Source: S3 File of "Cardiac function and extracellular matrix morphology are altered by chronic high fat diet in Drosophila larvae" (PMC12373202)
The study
The authors raise Drosophila larvae from hatching on control food, food with 10-40% coconut oil, or high-sucrose food, and examine body condition, the extracellular matrix around the heart, and heart function in late third-instar larvae.

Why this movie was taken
It is an example heartbeat from one live female yw (y1 w1118) larva fed the 40% coconut oil diet. The larva was stuck to a slide dorsal side up and imaged by optical coherence tomography (OCT), repeatedly scanning one cross-section at the widest point of the heart chamber. There is no stain or fluorescent marker; the grey level is the OCT signal. Single panel; no structure is labelled in the frames. 400 frames at 20 frames per second, about 20 s in total; no clock is printed. The horizontal and vertical scale bars are labelled 250 µm.

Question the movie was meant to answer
How does the heart, seen in cross-section, change in size and shape during beating in a larva raised on this diet?

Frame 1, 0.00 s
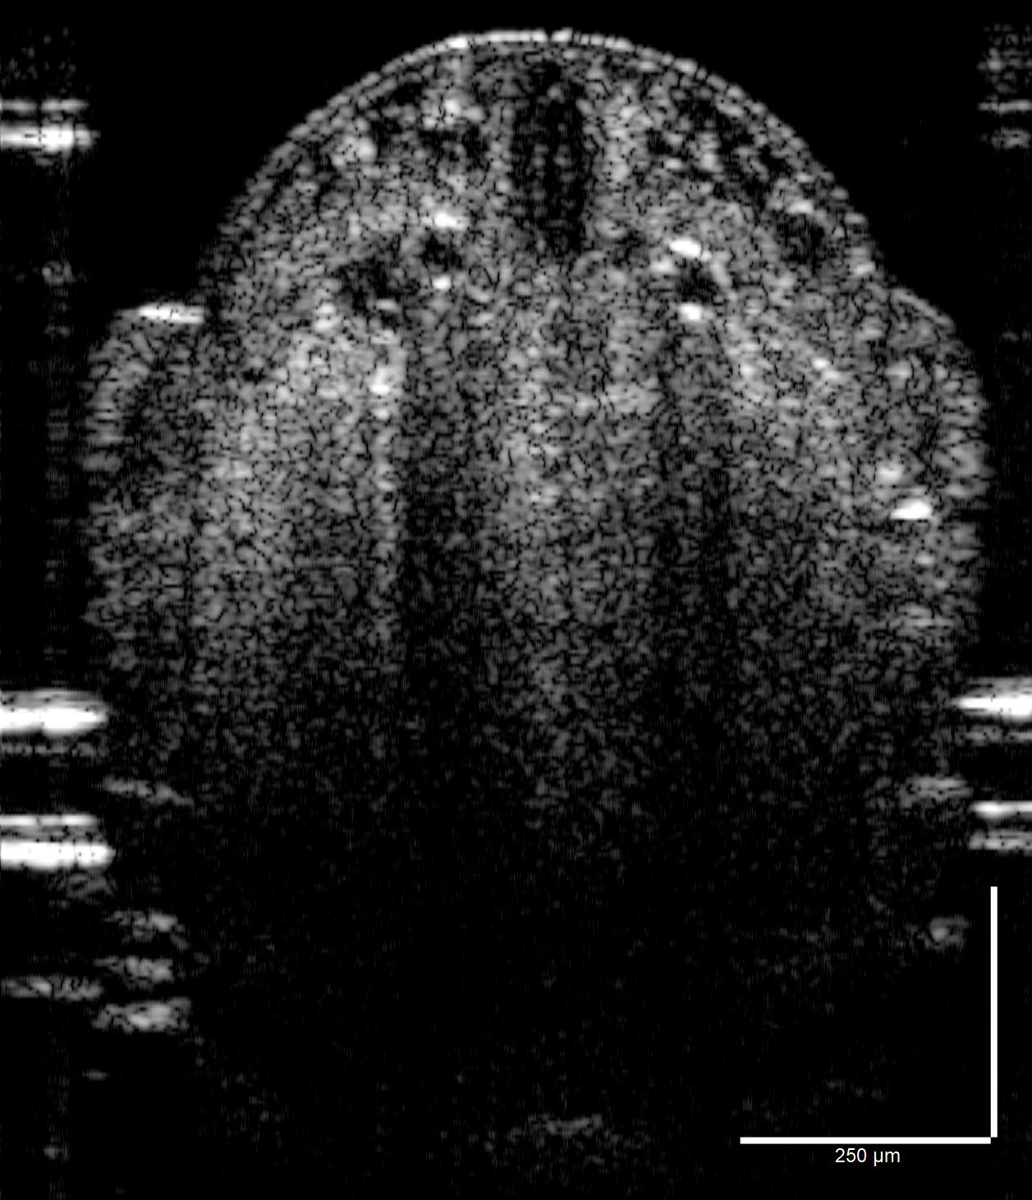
The larval heart is the posterior, wide part of the dorsal vessel, a tube built from two rows of cardiomyocytes facing each other around a hemolymph-filled lumen. It is known to beat myogenically: the cardiomyocytes contract to narrow the lumen, and the extracellular matrix and alary muscles, which suspend the tube from the body wall, help pull it open again so that hemolymph can enter through the ostia. A stiffer, weaker or remodelled matrix could therefore change either filling or emptying. The movie tests this in a larva raised on 40% coconut oil, by following one cross-section through successive beats.

Here the dorsal cuticle forms the bright outer arc over scattering muscle and fat body. The two dorsal tracheal trunks flank the midline; their air-filled lumens give paired bright wall reflections and shadow the tissue below. The heart should lie between them. The weakly scattering midline space beneath the cuticle, roughly 75-90 µm wide and 190 µm deep, is the leading candidate for its lumen, but no crisp wall encloses it, and it could partly be a hemolymph gap or shadow above the heart. One frame cannot separate diastole from systole; rhythmic movement will have to identify the wall and the phase.

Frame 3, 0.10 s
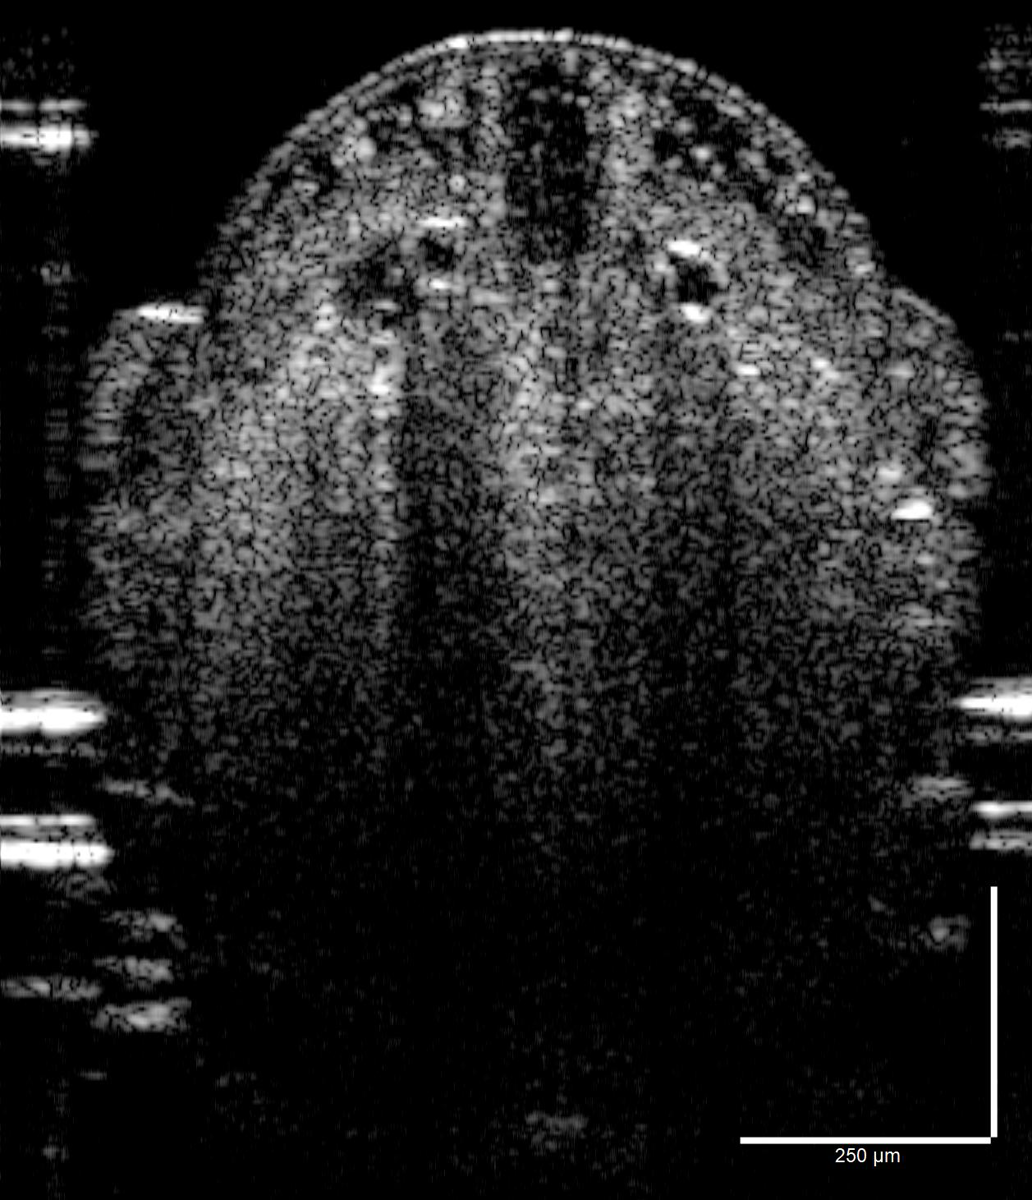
The heart may be relaxing slightly, but the change is too small to count as a definite diastolic step. The candidate lumen between the tracheal trunks changes little at 0.05 s, then looks modestly broader and a little deeper at 0.10 s, by perhaps 10 µm in each direction. That is close to the blur of its speckled edge. The cuticle holds still and the tracheal walls shift only a few micrometres, so whole-body movement does not easily explain the widening.

If the space is the lumen, cardiomyocytes letting go of tension would allow the matrix and alary muscles to draw the walls outward and let hemolymph in. A small displacement of neighbouring fat body or muscle, or speckle at the border, could look the same. Larval hearts are known to beat a few times per second, so 0.1 s covers only part of a cycle. The lumen assignment still depends on seeing this space narrow and reopen.

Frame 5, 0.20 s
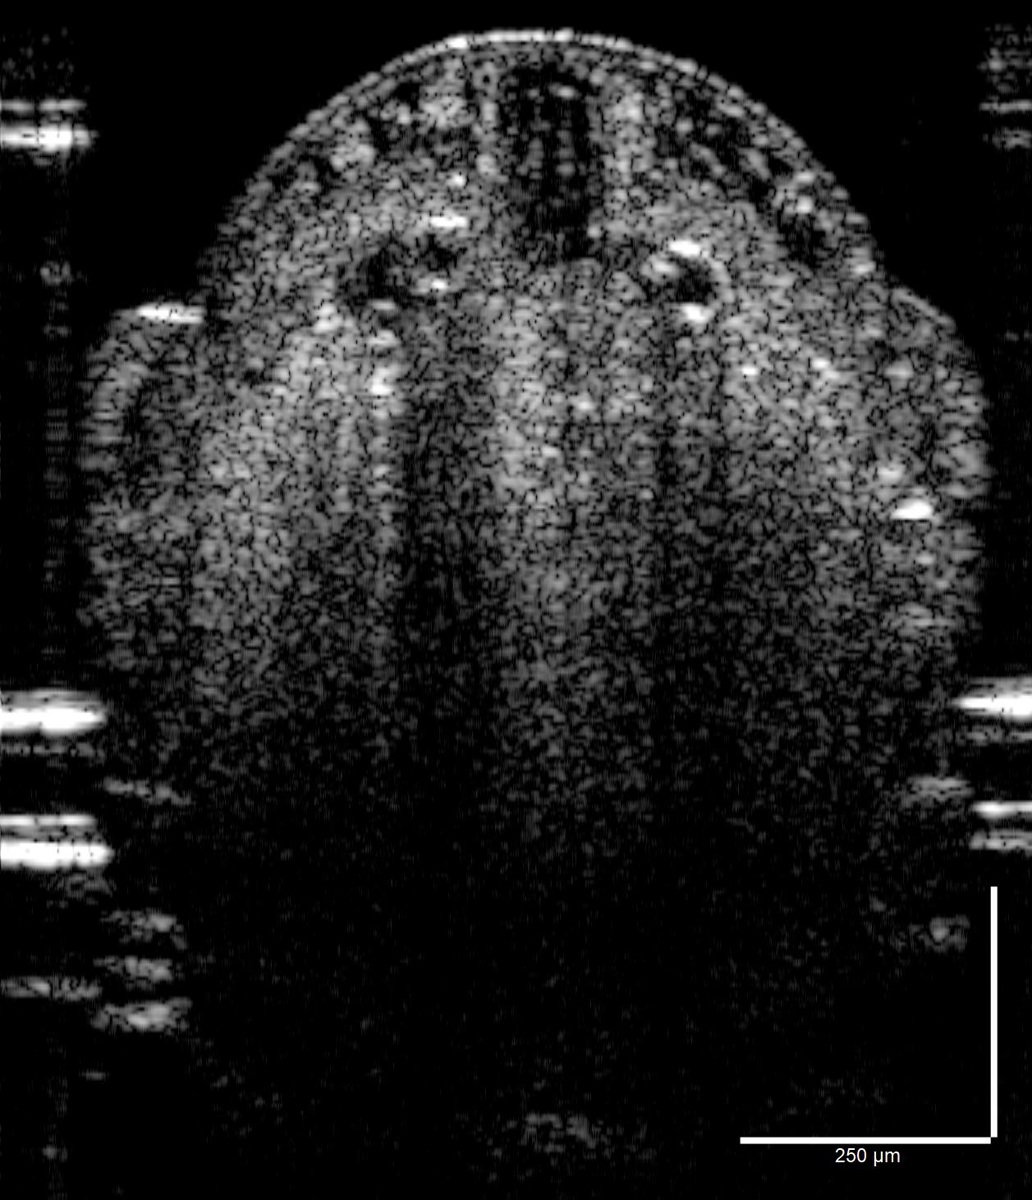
The heart is still relaxing, or is close to full diastole. Its candidate lumen is broader than at 0.10 s, by roughly 10 µm, and its floor a few micrometres deeper, so the possible relaxation seen then continues. The cuticle stays still, so the whole animal has not moved. Probably the cardiomyocytes have let go of most of their tension, and the matrix and alary muscles are holding the side walls apart while hemolymph enters, although the entry itself cannot be seen.

Faint vertical rows of scatter inside the space become more obvious at 0.20 s. They stay in place while the borders move outward, so they are unlikely to be the heart wall; cells in the hemolymph, uneven light reaching the tissue through the cuticle, or speckle could give them.

The trachea on one side keeps its place, while the opposite trachea gains a small reflection and a dark pocket on its midline side. A branch or fluid gap moving slightly in the scan plane could do this, driven by the heart or by body-wall muscle. A narrowing must follow before this phase can safely be called diastole.

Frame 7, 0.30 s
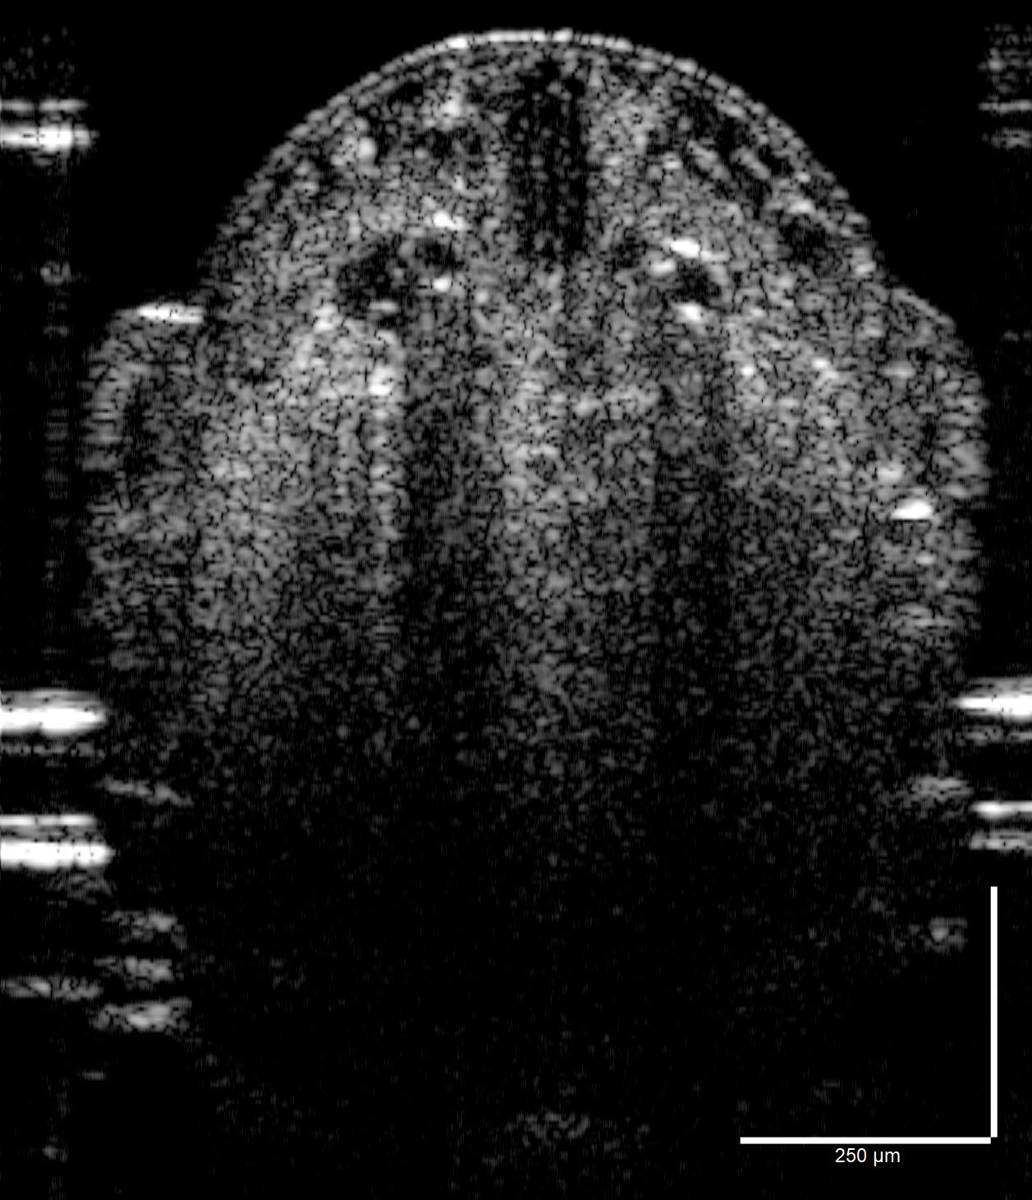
The heart is probably contracting, since its candidate lumen narrows over both steps. The space between the flanking tissue loses about 10-20 µm of width from 0.20 to 0.30 s, yet keeps nearly its full depth. Cardiomyocytes shortening around the tube could draw its side walls together like this, leaving a narrower, slit-like chamber. The cuticle stays still, so the animal has not simply shifted out of the scan. Coming straight after the wide state at 0.20 s, this fits a turn from diastole to systole.

The space remains open, so either systole is incomplete or part of it is hemolymph or shadow outside the heart. Fine vertical scatter persists inside without resolving into two approaching walls.

One trachea shortens its upper reflection as the lumen narrows but hardly changes position. Slight movement of surrounding muscle or fat body through the scan plane may do this, with or without a pull from the heart. Reopening is still needed to confirm a beat.

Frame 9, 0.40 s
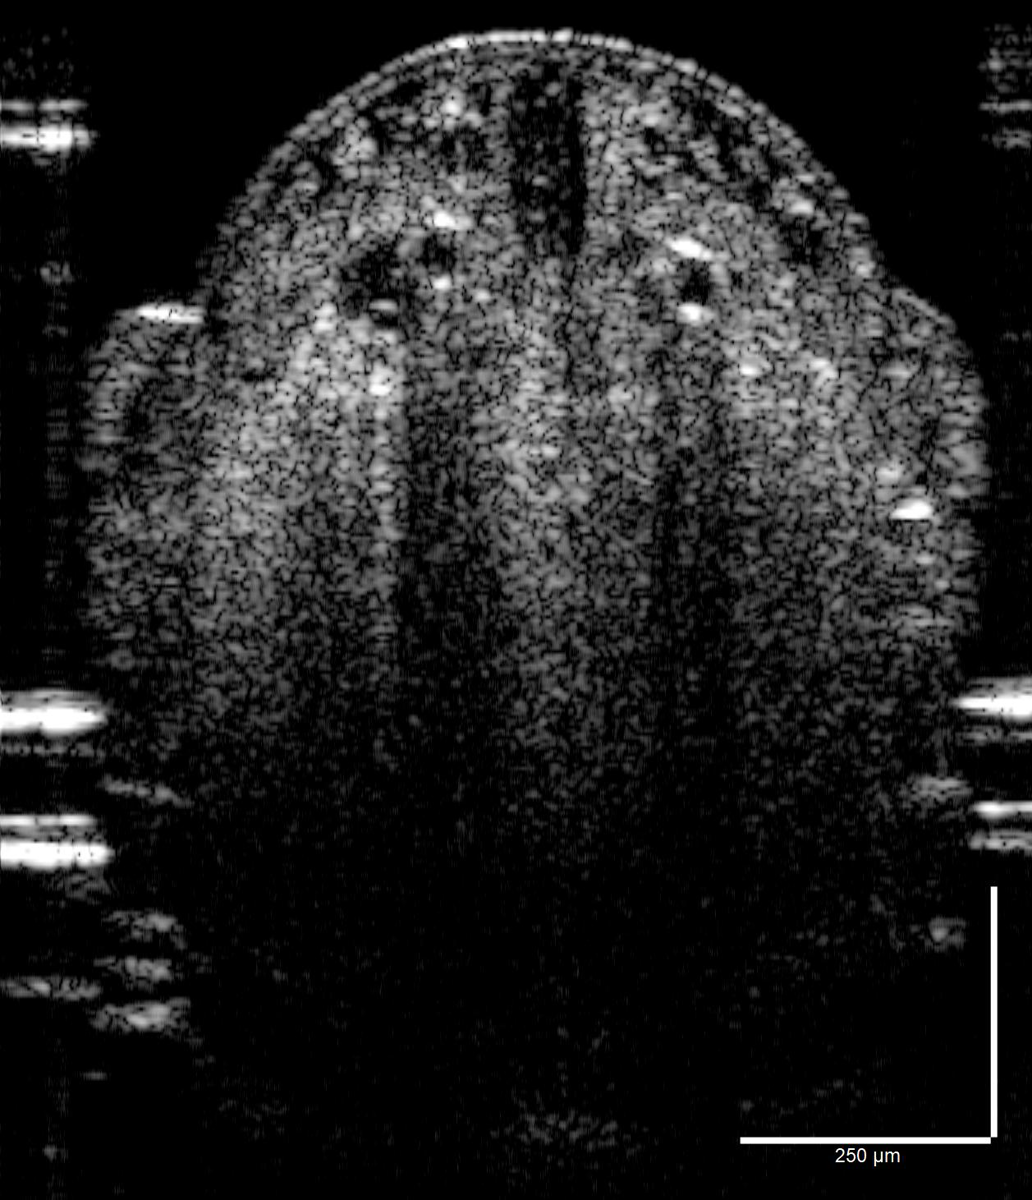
The heart does not visibly reopen. Its candidate lumen keeps roughly its narrowed width, and only the deep end tapers a little, by about the blur of its edge. If the space is the lumen, the cardiomyocytes may still be holding tension, but one full relaxation is still missing.

Inside the space, the vertical rows of scatter thin out by 0.40 s, leaving it darker toward one side, whose border with the neighbouring tissue is now sharper. Hemolymph scatters weakly, so cells or a fold of wall may have left this plane; speckle could do the same.

The reflection and dark pocket that appeared on the midline side of one trachea around 0.20 s are now fading, while its main wall reflections barely move. This reversal suggests a tracheal branch or fluid gap sliding through the scan plane. Lengthwise tissue movement could therefore also account for part of the apparent lumen narrowing, which makes the contraction reported at 0.30 s less secure.

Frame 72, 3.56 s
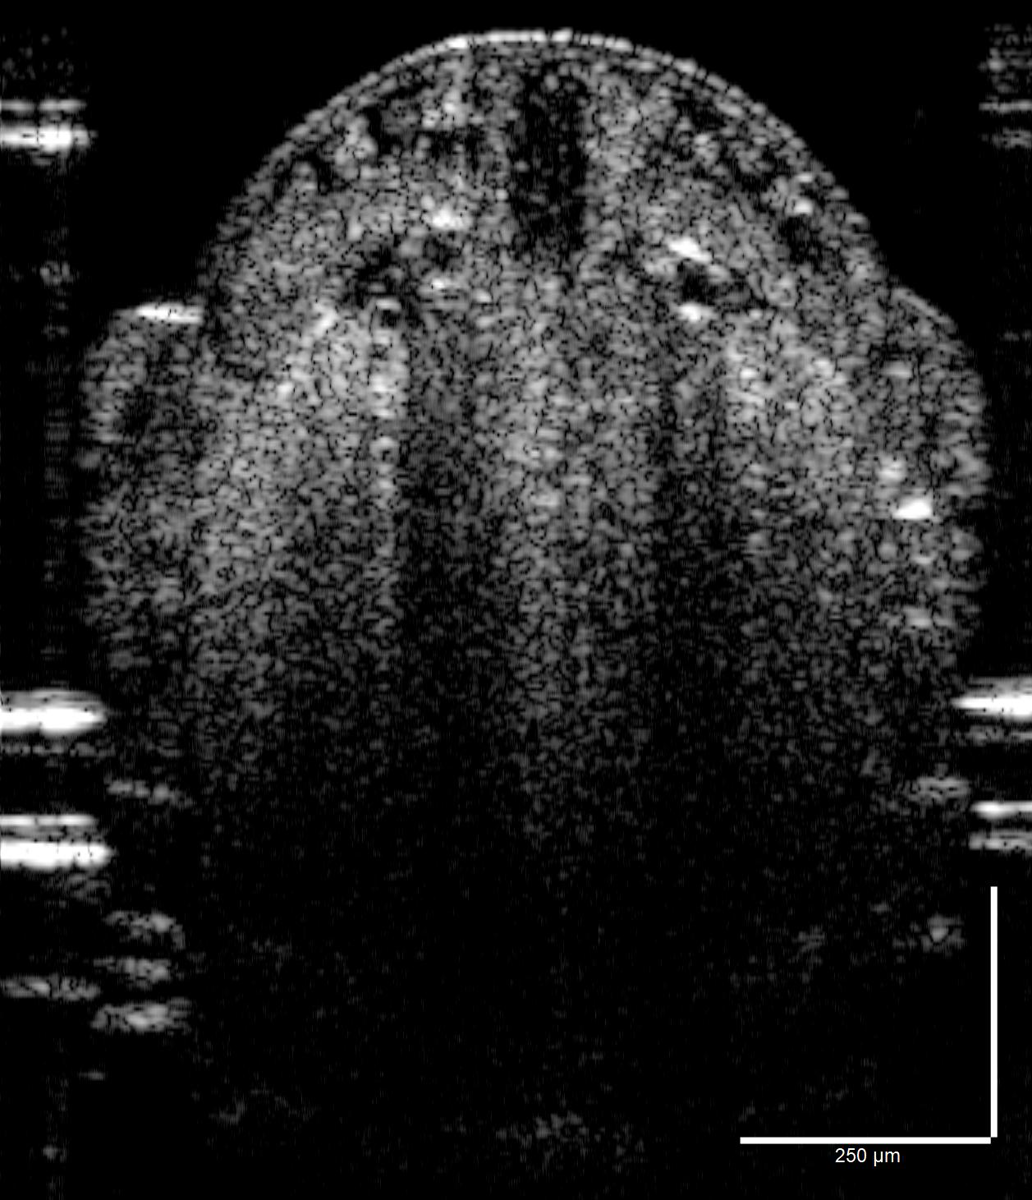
The heart beats steadily through this interval, completing eight cycles of about 0.4 s, or roughly 2.5 beats per second. It first reopens by 0.50 s, which makes the midline space likely to be the lumen and the narrowing at 0.30 s a real contraction. In the latest beat the lumen is narrowest and shallowest near 3.21 s. It begins to widen by 3.26 s, deepens by 3.31 s, stays broad until about 3.41 s, and narrows again from 3.46 s. The cuticle holds still throughout.

The cardiomyocytes probably release tension quickly, letting matrix and alary muscles pull the walls apart as hemolymph enters. Small scatterers inside the open space could be hemocytes or speckle.

The contractions differ in strength. Around 0.80 and 2.36 s the floor rises by about 30-35 µm and the chamber becomes slim, whereas at 0.40 and 3.56 s the floor hardly lifts. The space still never closes, losing about a fifth to a third of its width, though hemolymph or shadow outside an unresolved wall could hide deeper contraction. Diastolic size stays similar, so it is emptying that varies. The diet's role cannot be judged without a control.

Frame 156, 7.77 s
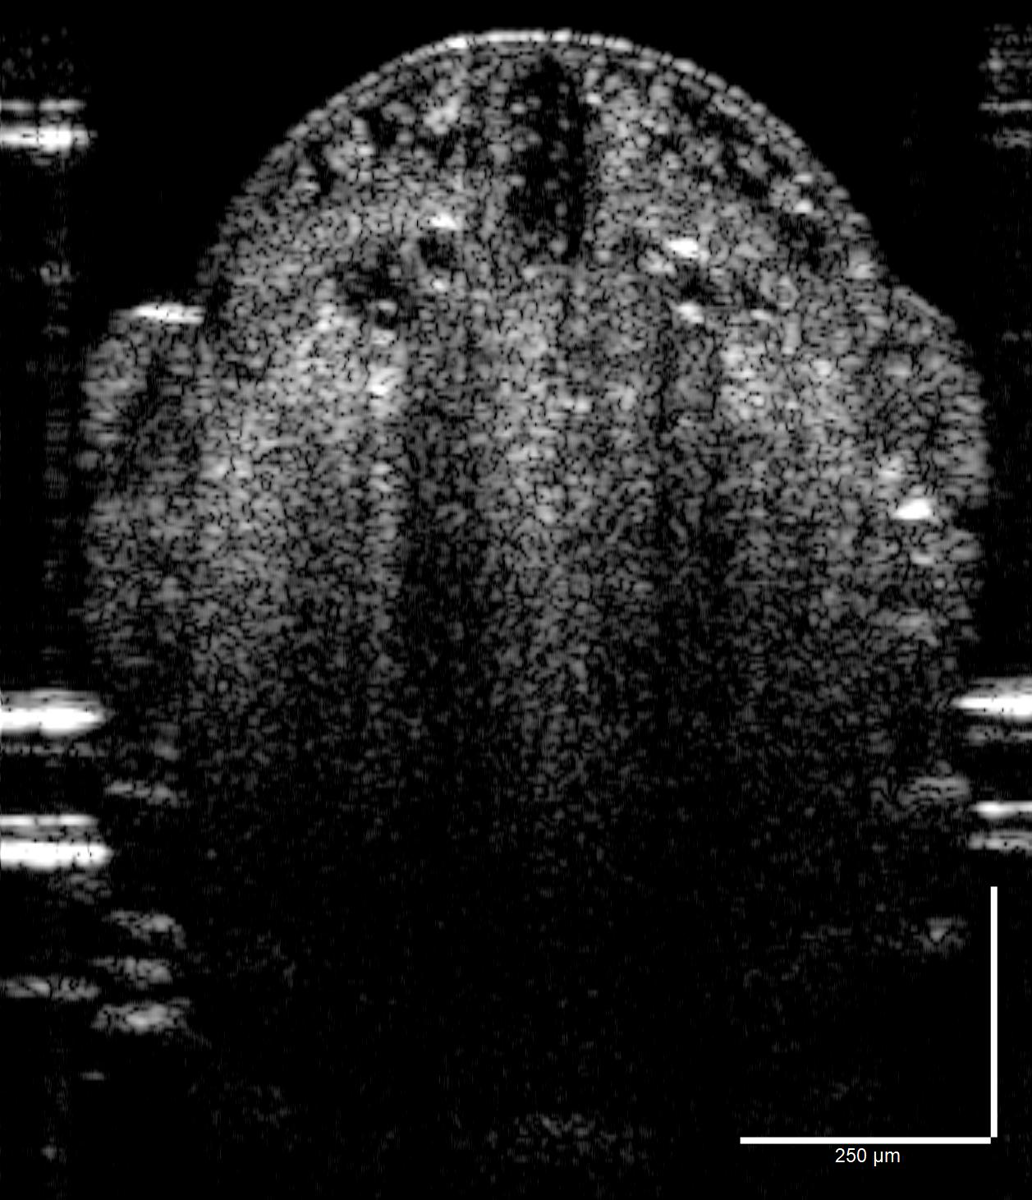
The heart has kept its pace, with ten contractions since 3.56 s at about 0.4 s each, but not a constant stroke. The floor lifts far in the contractions near 3.96 and 5.51 s and little in those near 5.92 and 6.72 s, and from 5.51 to 6.72 s stronger and weaker beats alternate. Diastolic size barely varies, so cardiomyocyte shortening probably differs from beat to beat; small movements of the chamber through the scan plane could add to this.

The latest beat is a weak one. The lumen is narrowest around 7.47-7.52 s, widens by roughly 20-30 µm to a maximum at 7.67 s, and is narrowing again by 7.77 s, while its floor moves no more than about 10 µm. The cuticle and tracheae barely move, so the motion is local. Probably the cardiomyocytes relax and the matrix and alary muscles draw the side walls apart. Opening takes about 0.1 s and narrowing is similarly quick. The whole frame gains contrast at 7.67-7.72 s, which exaggerates the lumen's darkness.

As the lumen narrows at 7.77 s, scatter fills one side and leaves a dark strip along the other, as at 0.40 s. Displaced hemocytes, a wall fold or speckle could do this. The chamber still never closes.

